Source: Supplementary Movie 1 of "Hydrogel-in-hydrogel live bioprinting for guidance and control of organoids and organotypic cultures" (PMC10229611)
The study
The authors let a light-sensitive liquid polymer diffuse into gels that already contain living 3D cultures, then solidify it into chosen shapes with a two-photon laser. They test this on several organoid and organ-like cultures.

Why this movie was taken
It belongs to the cancer part. Organoids of A549 cells (human lung adenocarcinoma), embedded in collagen gel, had pillars of PEG-based hydrogel, which is not cell-adhesive, printed around them 1 day after seeding in the gel. The text gives a pillar spacing of 10 µm for this experiment. Three bright-field panels sit side by side, each with a caged organoid; the right panel also has an organoid without pillars at its edge. Cyan is taken to be the printed hydrogel; the colour is not explained. The printed clock runs from 0 to 21 h 40 min over 66 frames, about 20 min apart. Scale bars 100 µm. The culture day at the first frame is not stated for the movie.

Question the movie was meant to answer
How do the organoids and the printed pillars behave over time, and does an organoid without pillars differ?

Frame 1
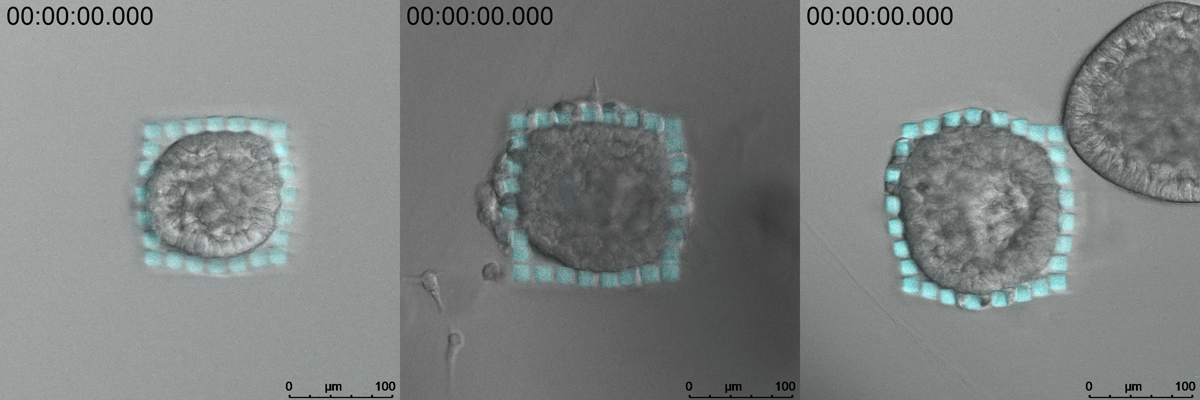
Each A549 organoid is a ball of lung adenocarcinoma cells held together by cell-cell adhesions. Division enlarges it against the surrounding collagen, and in other collagen cultures such cells can also grip fibres through integrins and pull themselves outward. The PEG pillars offer no such grip, so they act mainly as mechanical obstacles: growth must push them aside, or cells must squeeze through the gaps, where the stiff nucleus is usually the limiting part. The experiment asks which happens, with the uncaged organoid as a single comparison.

The three caged organoids already differ. The left one is compact, its smooth rim of radially arranged cells still inside the cage. The right one fills its cage and has cells lodged in a few gaps at its apex, base and one side, with smooth outer edges. Its pillar rows bow outward around it, probably because growth has loaded them, although one frame cannot exclude a printed curve. In the middle, cells occupy gaps and form clumps outside the pillars, with a pointed protrusion entering the collagen, so the barrier is already breached in two of three cages. The tapered single cells nearby look migratory, but may be escapees or separately seeded cells. The uncaged neighbour is larger, with a smooth, tall-celled rim and no visible invading cells, so lacking a cage does not by itself mean invasion.

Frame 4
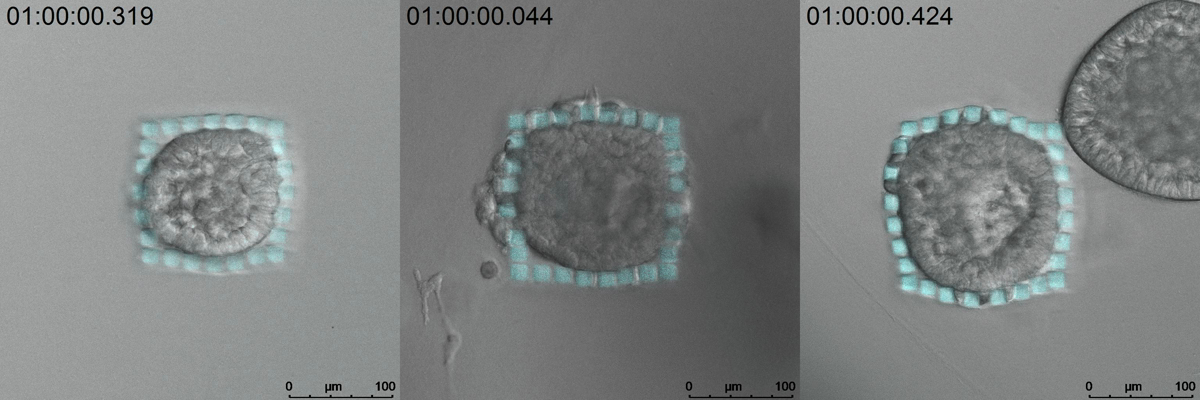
Over this hour the fast activity is in the single cells in the collagen, whose shape changes run on cytoskeletal time. Beside the middle cage, the upper tapered cell branches within 20 minutes, and from 40 minutes it looks like two thin, parallel spindles joined by a short bridge. These may be two cells lying together, perhaps daughters from an earlier division, or one cell with four arms. One arm reaches toward the lower cell, which sends up a fine process, and by one hour the two seem linked, though overlap in depth could mimic contact. Such remodelling probably reflects actin-driven protrusion with adhesion to collagen fibres. No cell has clearly travelled, so this is probing more than migration so far. The cell near the cage corner instead becomes a smooth sphere, through weak adhesion, entry into mitosis or early death.

The pointed protrusion above the middle cage shortens, so it was a reversible probe and not yet an established invasion path. The organoids and pillars hold their outlines. A549 cells typically need about a day to double, so one hour of growth would widen an organoid by only about 1%, too little to see here.

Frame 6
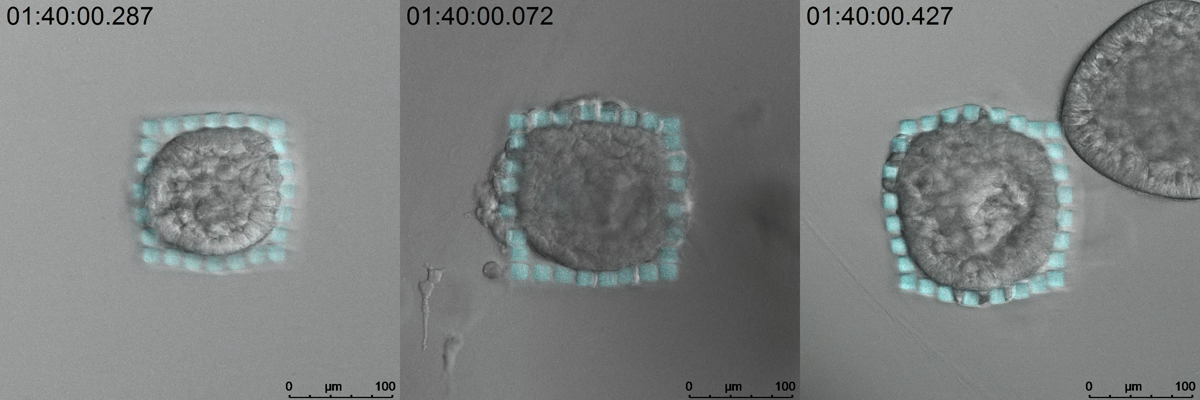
The branched body beside the middle cage is resolving into two cell bodies in a row, joined by a narrow neck. The upper body is compact and boxy with a short forked end; the lower is pear-shaped and sends a process roughly 25 µm farther from the cage over 40 minutes. Two touching cells, perhaps daughters pulling apart, explain this best, although one cell with a constricted waist is not excluded. The arm that seemed to reach the lower neighbour is withdrawn, so that link was brief contact or overlap in depth. Probably each body keeps the protrusions that hold collagen best and loses the others. The bodies have shifted little, so this is polarisation more than migration.

The escaped clump at the cage's side now pushes a pointed protrusion into the collagen, while the probe above the cage has vanished. Cells outside the pillars thus keep testing the matrix at changing sites. The rounded cell stays spherical and undivided, so mitosis and early death both remain possible. The organoids and pillars hold their outlines, caged or not.

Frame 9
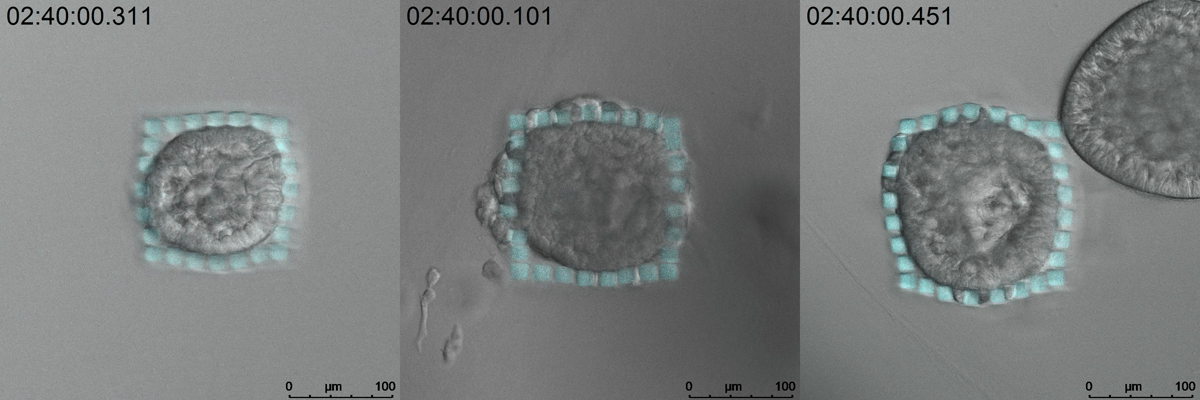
The cells outside the middle cage are pulling in rather than advancing, which suggests their grip on the collagen is still short-lived. The escaped clump has mostly withdrawn its pointed protrusion within 20 minutes. It shows only tiny spikes after that and a rounded outer edge by 2:40. Probably the adhesions at the tip failed to hold, so cortical tension and cell-cell adhesion drew it back.

The two linked bodies beside the cage separate further. The upper one gathers its forked end into a bulb, the lower one rounds up next to the neck while keeping its long process, and only a thin connection remains between them. A single polarised cell would not normally carry two such bodies, so they are probably two cells parting. The neighbouring lower cell first extends toward them by roughly 10 µm, then loses much of its tail and becomes compact. That order resembles a protrusion-contraction cycle, although partial rounding would look similar. The cell by the cage corner loses its smooth spherical outline without visible daughters, which favours respreading or deterioration over a completed division.

The organoids and pillars, caged or not, show no clear outline change.

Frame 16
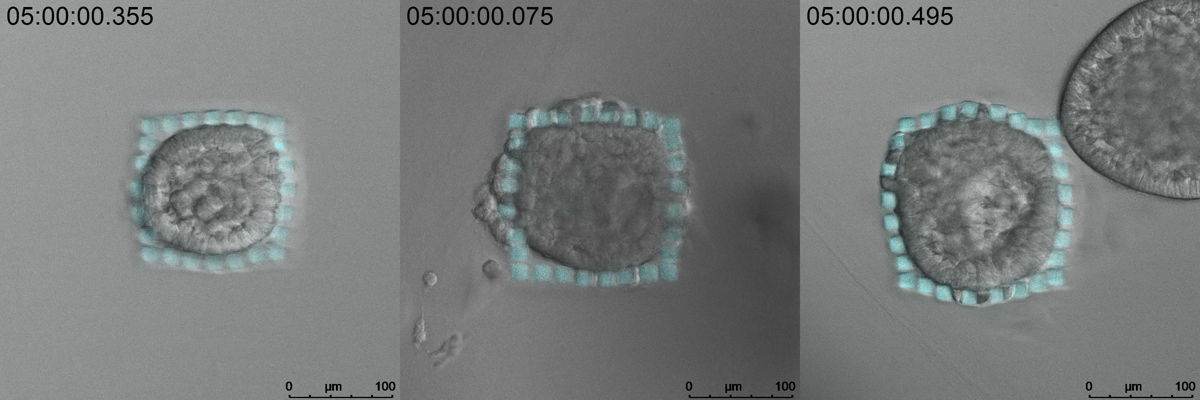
Cells inside the compact left organoid are rearranging while its boundary barely moves. The long oblique cell border near one upper corner fades, and cells in the core regroup into larger rounded profiles, while the radially arranged rim persists. Probably cortical tension and remodelled cell-cell junctions let neighbours shift without breaking the rim's cohesion, although cells moving through the optical plane could look similar. Nothing is seen to cross the pillars there.

Beside the middle cage, the bulb and the elongated body come apart at 3:20, as expected of two cells. Around 4:40 to 5:00 each points a fine process at the other, and at 5:00 a thin strand again spans the gap. It may be renewed contact, or a tether that had been out of focus. The lower cell spreads and branches again, supporting repeated probing. The corner cell is again round and undivided, while the escaped clump gains little ground.

The left organoid is only about 2% taller than at the start, at the edge of what can be measured, and no cage or neighbour changes more clearly.

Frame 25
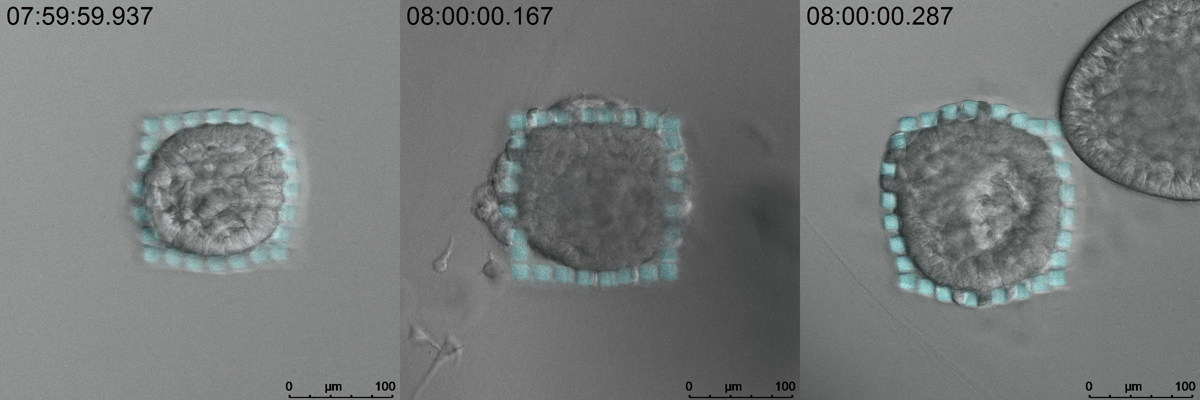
The left organoid has begun to load its cage. It is now about 4 to 5 µm taller than at the start, and pillars at mid-side have moved about 3 µm apart while the corners keep their spacing. That bowing is what slow internal growth against flexible posts would give. The right cage has opened by 2 to 3 µm, the middle one has not, and the uncaged organoid's edge has moved little. The left core keeps rearranging within an intact rim.

The bulb-shaped single cell beside the middle cage now behaves as a cell in its own right. It stays round until about 6:00, respreads by 6:40, and by 8:00 points one long process past the cage's side, its body roughly 15 to 20 µm from its 5:00 position. This is the first clear net travel, probably because protrusions now hold the collagen long enough for contraction to pull the body forward. One short move does not show attraction to the organoid.

Of the two lower cells, one grows a long process away from the cage, and from 7:40 the other touches it. The corner cell sends out a spike and loses its round outline without visible daughters, so it remains unresolved. The escaped clump rounds into lobes and stays against the pillars, consistent with cohesion outweighing invasion.

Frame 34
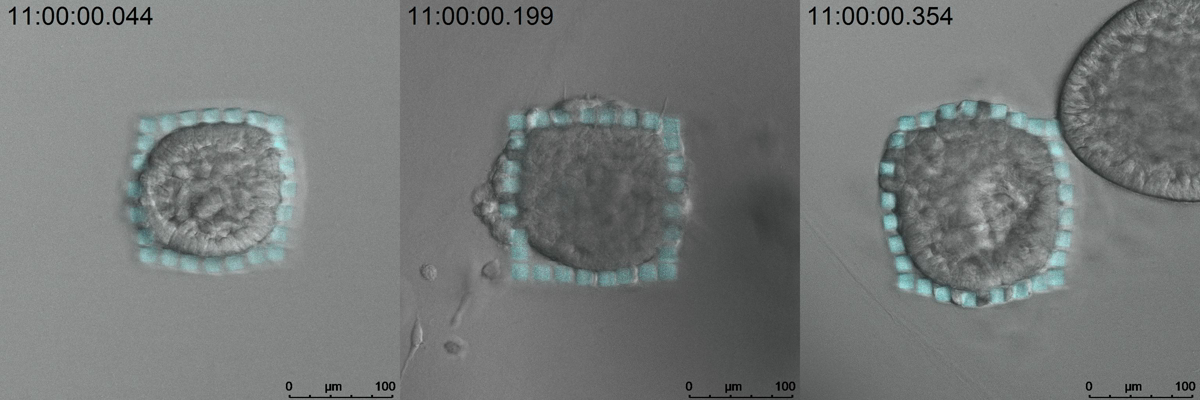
The single cells beside the middle cage keep cycling between spreading and contraction, and the one apparent advance has largely reversed. The upper cell draws in its process, is round by 9:00, and ends roughly 15 µm back from its 8:00 position, so its earlier move was an excursion and not sustained migration. Probably its leading adhesions gave way.

The lower pair parts by 8:40. One rounds, then respreads as a spindle by 10:00. The other loses its long outward process and becomes a cluster of dark lobes until 9:00, which could be blebbing or two overlapping cells. From 9:20 it sends a rod-like process toward the cage-corner cell. By 11:00 a gap separates that rod from the lower cell's body, so it may belong to another cell or be a piece pulled free; a link out of focus is also possible.

Cells above the middle cage put out fine, straight filopodium-like spikes into the collagen, but no bodies follow; the side clump still clings to the pillars.

The left organoid is now about 6 µm taller than at the start, and its mid-side pillars stand 4 to 6 µm farther apart against about 1 µm at the corners, so the cage is bowing. The right cage has opened by about 2 to 4 µm. The middle cage has narrowed by up to about 3 µm, as if its contents no longer push outward.

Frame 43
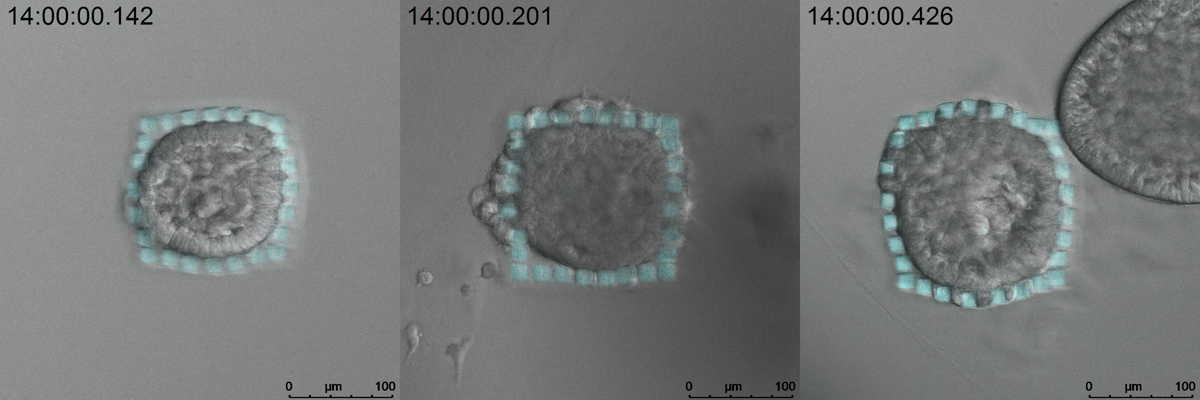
The outermost cell beside the middle cage appears to divide. It draws in its long spindle by 13:00, is a smooth sphere at 13:20, and at 13:40 is replaced by two smaller rounded bodies with a cleft between them. By 14:00 they elongate again, one with a tail. Rounding followed by splitting within about 40 minutes fits mitosis better than lost grip, and the bodies lie along the former spindle's axis. In other cells the division axis likewise tends to follow interphase shape, even through rounding [PMC7521479]. A second cell shifting from another depth is less likely.

The detached rod shortens into a compact body beside the corner cell by 12:00, so it acts as a separate cell or large fragment. The remaining lower cell lengthens and branches. None of these cells makes sustained progress.

In the right cage, cells fill a second gap at the apex and start to wrap another pillar at the base, with smooth edges, as expected if growth pushes a cohesive mass into openings. Beside the left organoid, a smooth lobe spans the outer faces of two pillars from about 12:20. A dark shape lay in that gap from the start, so it may be a cell moving outward or an earlier escapee rising into focus. The left organoid is now about 8 µm taller than at the start, and its cage bows further.

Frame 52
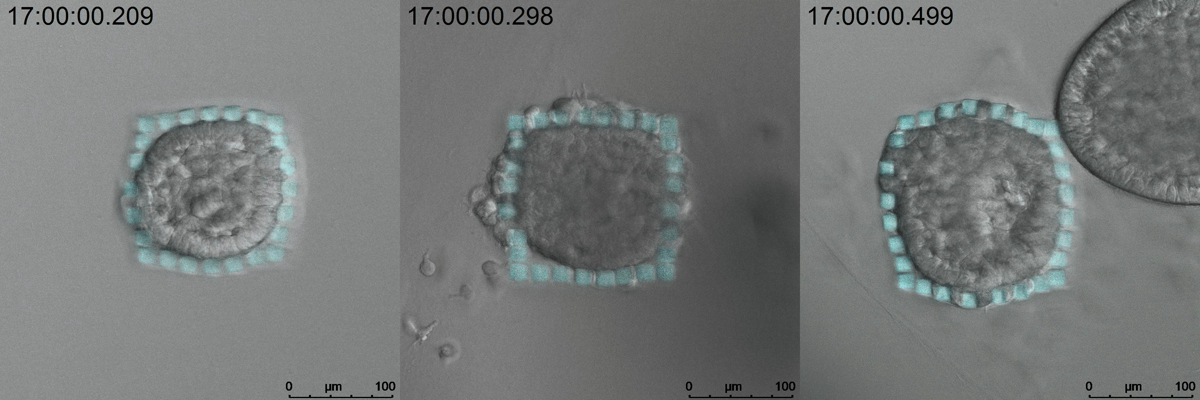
The right organoid's cells go on filling the spaces between its pillars. A third gap at the apex is occupied, and at the base the organoid's edge now runs continuously past another pillar. Growth pressure probably pushes cohesive cells into the openings. Their smooth outer edges fit bulging better than active invasion, although a small pointed spike appears at the base at 16:40 and lengthens by 17:00.

The left organoid is about 10 µm taller than at the start and its mid-side pillars stand 8 to 9 µm farther apart, against about 3 µm at the corners. The smooth lobe outside two of its side pillars persists without spreading into the collagen. The middle cage keeps narrowing slightly.

Beside the middle cage, the two bodies from the apparent division are visible side by side from 15:20. One is rounded to oval and out of focus; the other is branched, then a thin spindle. The other lower cell draws in its arms and rounds. The corner cell sends a process to the escaped cells at the pillars at about 16:00, seems to touch them, and lets go by 16:40. The upper cell stays round until then, before regaining a short tail. Neighbours cycling out of step suggest that each cell's own grip and contractility set the rhythm, more than a shared cue.

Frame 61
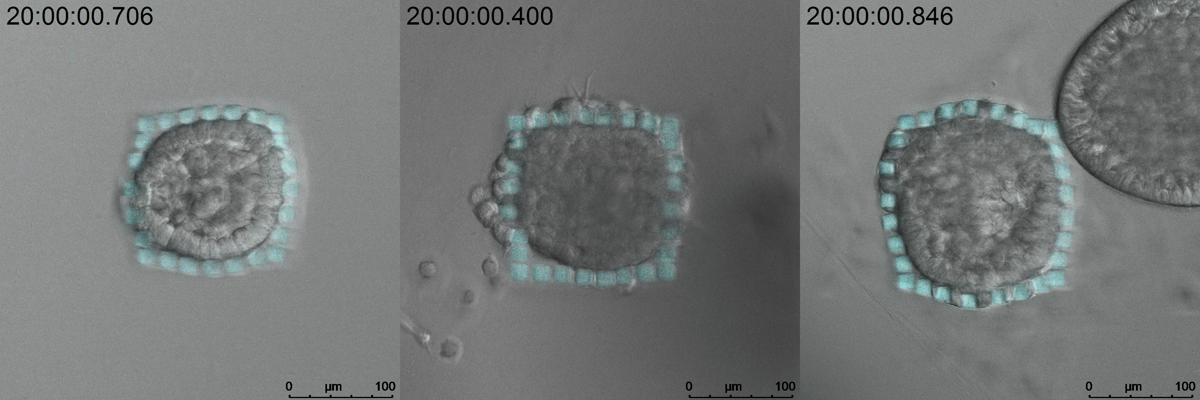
The left organoid's growth is steady but slow. At the roughly one-day doubling I cited for A549, 20 hours should widen an organoid by about 20%; this one has gained about 12 µm, or 9%. If growth is equal in all directions, that is a volume doubling in about two days. The cage is unlikely to be the whole explanation, because each visible edge of the uncaged organoid has also advanced only about 5 to 7 µm since 2:40, close to each edge of the caged one. Probably division is slower in these packed balls, is offset by cell loss, or is resisted by the collagen. The middle cage has instead narrowed by up to 6 µm, so its organoid is not pushing outward in this plane.

Activity inside the outlines continues. In the left organoid an oblique border reappears near the upper corner, so its earlier fading may have been cells passing through focus as much as junction remodelling.

Beside the middle cage, the two bodies left by the apparent division stay end to end in a line that runs outward. The inner one pulls in its branches by 18:00 and later points a thin tail back inward, while the neighbours are mostly round by 20:00. Cells above the cage extend two fine spikes by roughly 10 µm without bodies following, and the side clump keeps its rounded lobes. Probing still outpaces invasion.

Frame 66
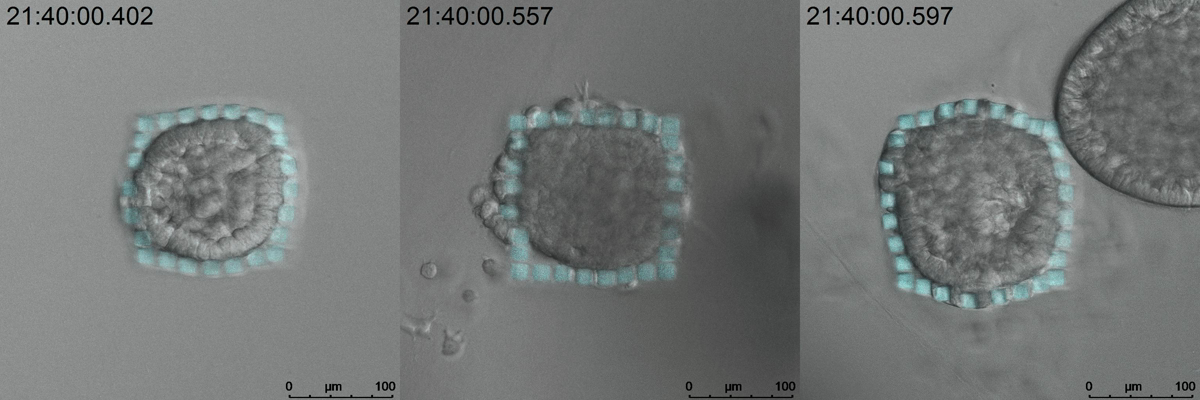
The system ends as it has run, with single cells remodelling around organoids that stay cohesive. Beside the middle cage, the inner of the two outermost bodies grows short branches by 21:20 and seems to touch its rounded neighbour, which has put out a process toward it. By 21:40 that contact is gone, the branched body has spread, and the neighbour carries two short points on its upper side. Both probably reset their grip on the collagen; the regained processes argue against settled rounding, although blebbing from stress could look similar. The three cells nearer the cage stay rounded.

The fine spikes above that cage draw closer together at the same base, and still no body follows. The side clump keeps its lobes against the pillars.

The left organoid ends about 13 µm, or 10%, taller than it began, and its mid-side pillars stand 10 to 12 µm farther apart against about 4 µm at the corners. The posts therefore yield. The right cage has opened by about 3 to 6 µm, so growth can explain at least part of its curve, and its cells sit in more gaps than at the start. The uncaged organoid, seen only in part, keeps a smooth rim while its edges creep outward. The pillars neither seal cells in nor stop growth, but one uncaged neighbour cannot show what caging changes.

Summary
A549 organoids cohere through cell-cell adhesion, while PEG pillars give their cells little to grip. Growth must therefore bend the cage or push cells through its gaps, and both are seen. The left organoid grows steadily, by about 13 µm (10%) in height over 21 h 40 min. Its cage, nearly square at 0 h, bows: opposite mid-side pillars end 10 to 12 µm farther apart, corners only about 4 µm. The right cage opens by about 3 to 6 µm, mostly by 14:00, and its cells fill more gaps at the apex and base. The middle cage, with cells already outside at 0 h, narrows by up to about 7 µm in places while its corners hardly move. The uncaged organoid's visible edges advance by about 6 to 8 µm after 2:40.

The left organoid's core rearranges within a persistent radial rim. Single cells beside the middle cage cycle between spreading and rounding. One moves roughly 15 to 20 µm by 8:00, then largely returns. The outermost rounds at 13:20 and appears to divide by 13:40. Fine spikes above that cage persist late, but no bodies follow.

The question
Partly answered. The pillars stay standing as a ring, but they are neither rigid nor sealed. They bend with the left organoid and, less, with the right one. Cells enter new gaps in the right cage from about 11:00, as a smooth front. A smooth lobe appears outside two left pillars from about 12:20, but a dark shape lay in that gap at 0 h, so a new escape is not proven. No cell is seen to leave a cage and travel through the collagen.

The uncaged organoid keeps a smooth rim, releases no visible cells and advances at each edge about as fast as the left caged one, so neither behaviour nor growth differs clearly. It is larger, partly out of view and single, so the effect of caging remains unanswered. Compactness without a cage is not surprising: in another study A549 spheroids in collagen stayed compact, with few protrusions and few disseminated cells [PMC11665421].

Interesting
1. The left cage bows outward while the breached middle cage is drawn slightly inward. Cells outside the pillars might relieve growth pressure or pull on the collagen, or the middle organoid may simply not grow. The right cage has occupied gaps yet still opens, so breaching alone does not decide it. Low confidence, with one cage each. Test: vary gap width, track pillar deflection and block proliferation or contractility.

2. Tall cells form a radial rim around a disordered core in the left, right and uncaged organoids, but less clearly in the middle one. This could be epithelial polarity that favours cohesion over invasion. The rim is clear; its meaning is moderately uncertain, since focus affects it. Test: stain for laminin, E-cadherin and apical markers, then disrupt E-cadherin.

3. About three separate bodies lie beside the middle cage at 0 h and about six by 17:00. One pair parts at 3:20, a rod becomes a separate compact body at 11:00 to 12:00, and one cell appears to divide at 13:40. So these cells probably proliferate there, although overlap in depth and fragments could inflate the count. Moderate confidence in the division, low in the rest. Test: image nuclear-labelled cells in 3D at shorter intervals, with a death marker for the rounded ones.

